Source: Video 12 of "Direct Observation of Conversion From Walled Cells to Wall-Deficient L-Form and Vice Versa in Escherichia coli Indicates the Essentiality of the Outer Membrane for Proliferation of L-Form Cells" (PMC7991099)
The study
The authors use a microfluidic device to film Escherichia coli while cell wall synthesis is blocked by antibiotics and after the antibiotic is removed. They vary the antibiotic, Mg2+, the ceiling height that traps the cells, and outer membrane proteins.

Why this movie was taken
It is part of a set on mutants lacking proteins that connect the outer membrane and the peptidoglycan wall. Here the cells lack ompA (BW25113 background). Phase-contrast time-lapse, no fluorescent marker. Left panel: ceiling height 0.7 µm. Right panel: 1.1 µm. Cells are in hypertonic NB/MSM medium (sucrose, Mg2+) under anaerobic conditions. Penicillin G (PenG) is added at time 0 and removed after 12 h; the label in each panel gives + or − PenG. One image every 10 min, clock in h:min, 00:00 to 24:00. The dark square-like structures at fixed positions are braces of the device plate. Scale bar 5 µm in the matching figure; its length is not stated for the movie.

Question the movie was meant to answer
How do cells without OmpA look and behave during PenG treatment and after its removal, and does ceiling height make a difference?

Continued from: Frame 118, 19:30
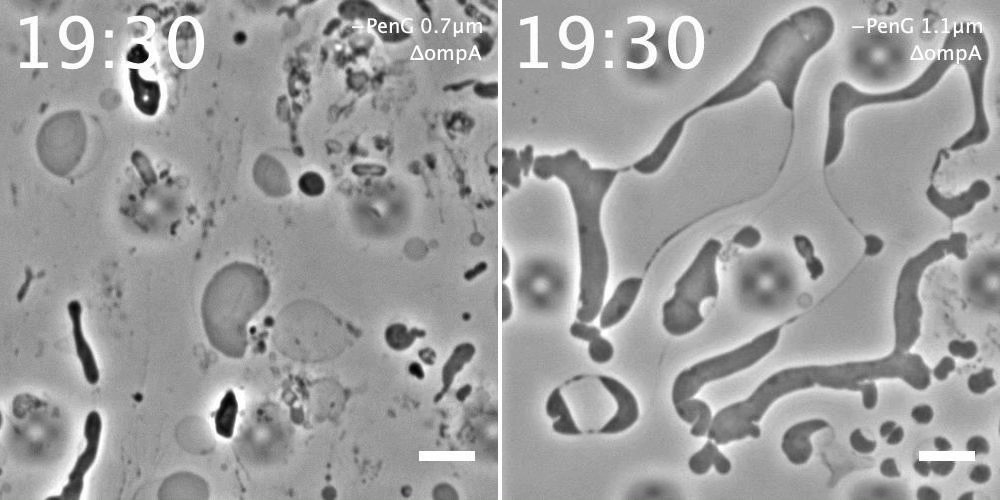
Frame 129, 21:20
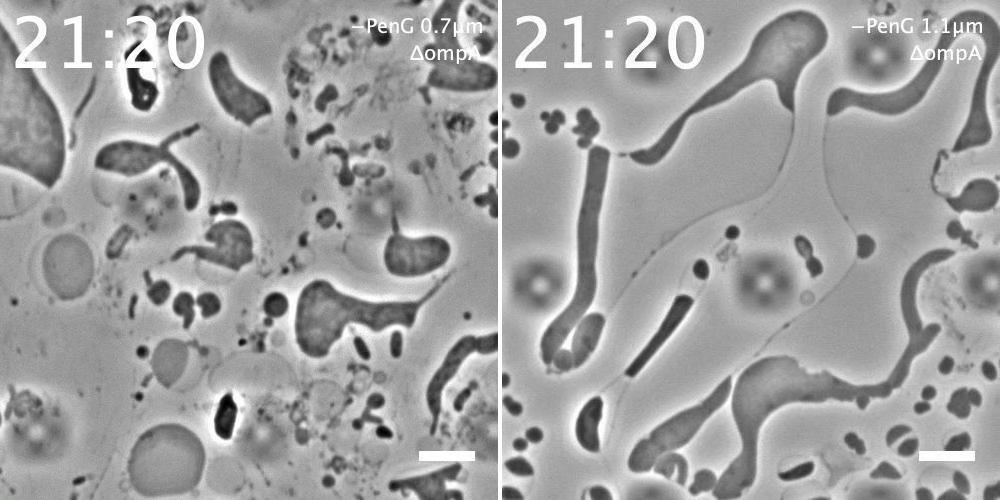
At 0.7 µm, rods now grow and divide in view beside wall-deficient cells. The short rod first seen at 18:40 divides by 19:40, and its two daughters keep an even width while lengthening about 1.4-fold between 19:50 and 20:40. Both features point to a load-bearing wall and a working septum. Because the rod probably came from the soft cell that broke up at the field's edge, it was more likely rebuilt than spared. Another stub from that cell lengthens into a slender rod, and the club stretches into a thick filament with a pinch near one end by 21:20. Large mottled cells still arrive with tails and bend, so recovery is patchy. One slender product of the 19:30 parting shortens and widens by 20:10, as a soft cell released from tension would.

At 1.1 µm, the left tube sheds its beaded top and becomes smooth and nearly uniform; tension between its attached ends could do this without new wall. The central cell narrows, darkens and parts by 21:10 into a straight rod-like piece and a crescent; their blunt ends suggest cytoplasm shrinking inside a shared envelope. Slits in the small bodies widen into clear compartments, so they look periplasmic rather than septal. The lower network's notches mostly smooth out as it bulges.

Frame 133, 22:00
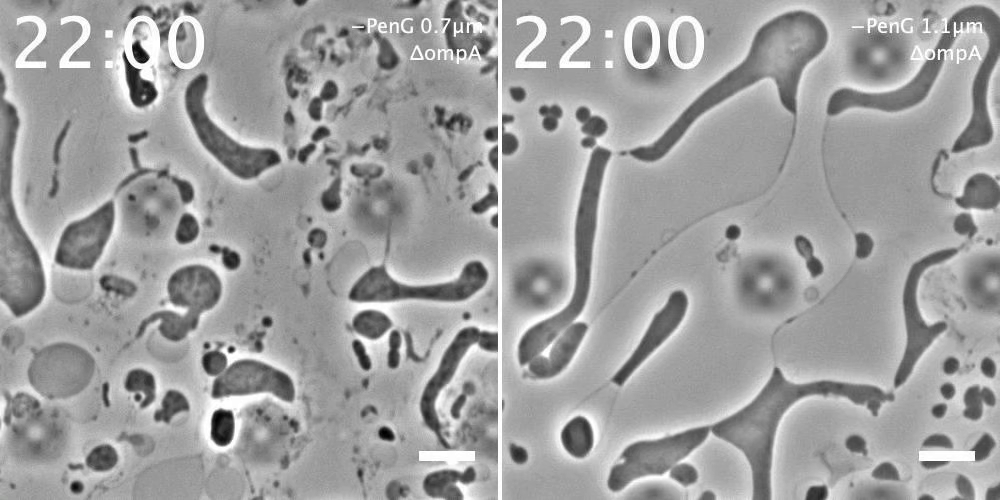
Recovery at 0.7 µm reaches a second round of rod division. The two nearly stationary sister rods lengthen and both become waisted at midcell by 22:00, at constant width, which strengthens the case for working lateral wall and septal synthesis.

Nearby cells still divide without a visible septum. A branched cell draped around a brace thins at its bridge by 21:30; only a thin strand holds its arm by 21:50, and the arm splits into two rounded bodies by 22:00, while the main body is drawn away behind its blister, still tethered. Flow pulling against the brace probably supplies the tension. The large lobed cell sheds its tail, which rounds up, and then stretches into a dumbbell.

At 1.1 µm, the central straight piece lightens and widens into a club, and the bead at its tip merges with it. That supports reversible cytoplasmic shrinkage within a shared envelope, so its rod-like outline did not come from a rebuilt wall. The lower network is drawn to a point where an envelope strand attaches, and its link to the hooked arm narrows to near-separation.

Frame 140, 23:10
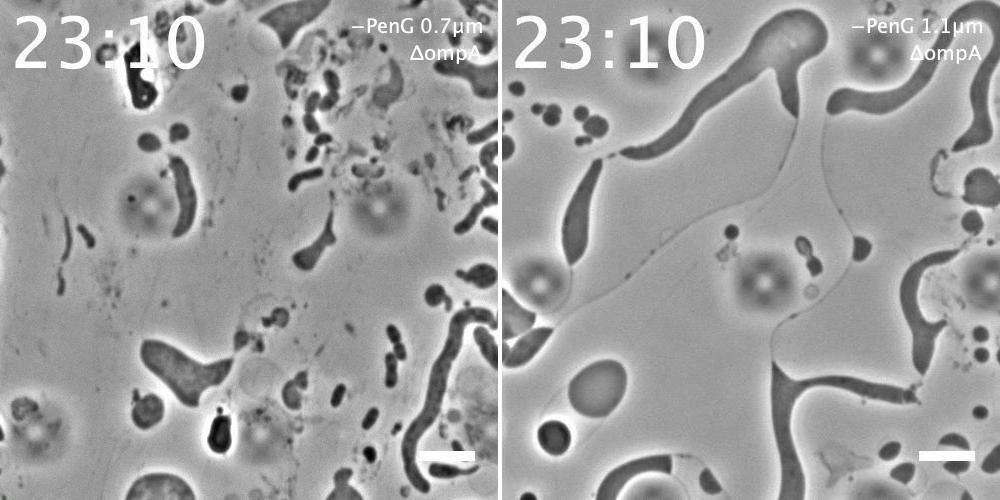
Eleven hours after washout, two modes of proliferation coexist. At 0.7 µm, both sister rods have divided by about 22:10; one pair stays in place and becomes a chain of pinched rods by 22:50, strengthening the case for working septal synthesis. The filament that grew from the club keeps lengthening. Small bodies in the debris also become short rods and chains, probably as lateral wall synthesis resumes.

The larger cells remain soft. The crescent stretches into a bulb with a long neck, then parts by 22:50; its slender half stays by the brace while the bulky half moves off. The cell tethered to the brace draws into a long ribbon and leaves view, consistent with flow-driven tension.

At 1.1 µm, the left tube narrows and breaks between 22:20 and 22:40, leaving a spindle, so its even width did not reflect a rigid wall. The lower network also parts, its cytoplasm retreating to blunt ends still joined by faint envelope. The central club becomes a pale oval by 22:50 and roughly doubles in area between 22:40 and 23:10 while losing contrast, so it lacks a rigid wall and swelling has probably diluted its cytoplasm.

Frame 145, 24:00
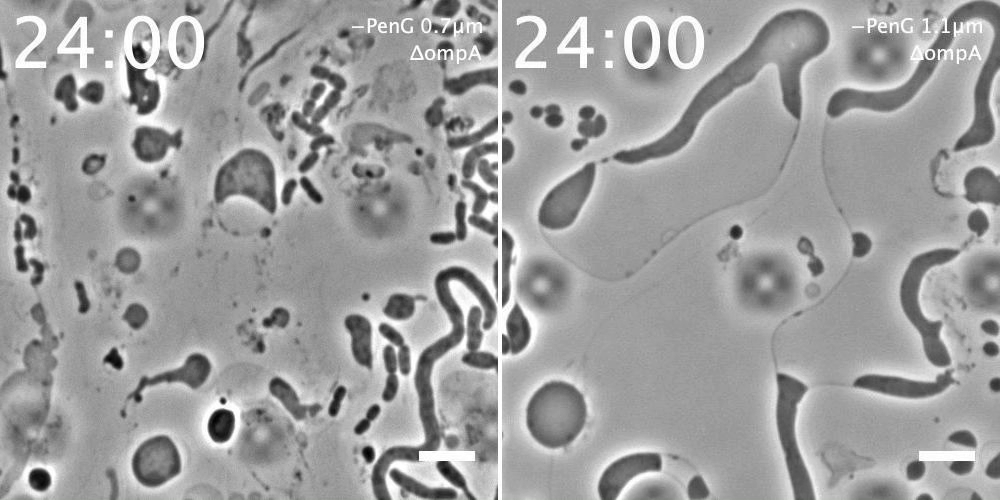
By 24:00, cells at 0.7 µm are proliferating as walled rods, while those at 1.1 µm still behave as fluid, wall-deficient bodies. At 0.7 µm, the rods beside the long filament lengthen and separate, a lower one constricts at midcell by 24:00, and chains in the debris become more regular, which favours working lateral and septal wall synthesis. The filament extends and buckles at constant width, so it probably has a wall but is slow to divide. Large cells with blisters still arrive, and the crescent's slender half rounds up by 23:40.

At 1.1 µm, the pale oval and its dark neighbour become one body of intermediate density and roughly their combined area between 23:40 and 23:50. Their inner membranes probably fused as the shared outer envelope collapsed into ragged fringes. Elsewhere, the spindle loses its lower attachment and relaxes into a teardrop, and the side arm parts by 23:40, leaving a strand.

Different starting densities and through-flow prevent attributing this contrast to ceiling height alone.

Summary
E. coli's shape depends on building its peptidoglycan wall faster than hydrolases cut it. PenG blocks the building, while sucrose and Mg2+ probably prevent immediate bursting. The ΔompA cells began as rods at 00:00, elongated, then bulged from about 01:30, often at midcell or near a pole. By 04:20 many were wall-deficient bodies with large clear compartments, probably swollen periplasm beneath detached outer membrane. Some lysed (04:30, 04:40, 12:20), but others kept growing. The cytoplasm bent into crescents and horseshoes (08:50), then thinned and parted irregularly, resembling L-form fission driven by excess membrane and tension rather than septa.

PenG removal at 12:00 brought no prompt return to rods, presumably because cells need active penicillin-binding proteins and a new wall template. At 0.7 µm, a soft cell with rod-width legs broke up between 18:00 and 18:40; a short rod beside it divided at 19:40 and again at about 22:10, and its club-shaped fragment became a long filament by 24:00. Soft cells persisted. At 1.1 µm, surviving cells formed large tubes and networks (19:30) that still stretched, parted and apparently fused to the end.

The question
Largely answered for this movie. During PenG, ΔompA cells at both heights became enlarged wall-deficient bodies with prominent periplasmic compartments; some survived and fragmented, others lysed. After removal, irregular fission continued for hours. At 0.7 µm rods then proliferated, and the filament, and probably the first dividing rod, trace to one soft cell. At 1.1 µm I saw no rod recovery by 24:00; the slits in small bodies at 19:30 widened into clear compartments rather than acting as septa.

The height contrast is not special to this mutant. In the study's wild-type PenG movie (Supplementary Movie 2), rods also formed a dense colony at 0.7 µm while cells at 1.1 µm kept large clear compartments and regained no rods. Wild-type cytoplasm at 1.1 µm stayed compact, whereas ΔompA spread into networks, but with one field each, starting density and flow also differ, so neither height nor OmpA loss can be isolated.

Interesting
1. Distant cytoplasmic bodies stay joined by fine strands at 1.1 µm (19:30, 24:00), and two bodies became one of their combined area at 23:40–23:50. Inner membrane may divide and refuse inside a shared outer membrane, making fission reversible. Confidence is moderate for both. Two membrane labels, with photobleaching of cytoplasmic and periplasmic GFP, would test it.

2. Rods at 0.7 µm arose from narrow legs and small fragments, not from the large bodies. Small size may ease recovery: in giant E. coli protoplasts, division during regeneration fell sharply above 350 fL and needed FtsZ (PMC6463199). Alternatively, legs may keep old wall as a template. Confidence is moderate, from one lineage. A fluorescent D-amino acid pulse before PenG, with FtsZ-GFP, would separate these.

3. Cells drift, snag on braces and then part (21:30–22:00), so flow may drive division without septa. Confidence is moderate, since growth and crowding could also pull. Varying flow at fixed density, with FtsZ depleted, would test this.

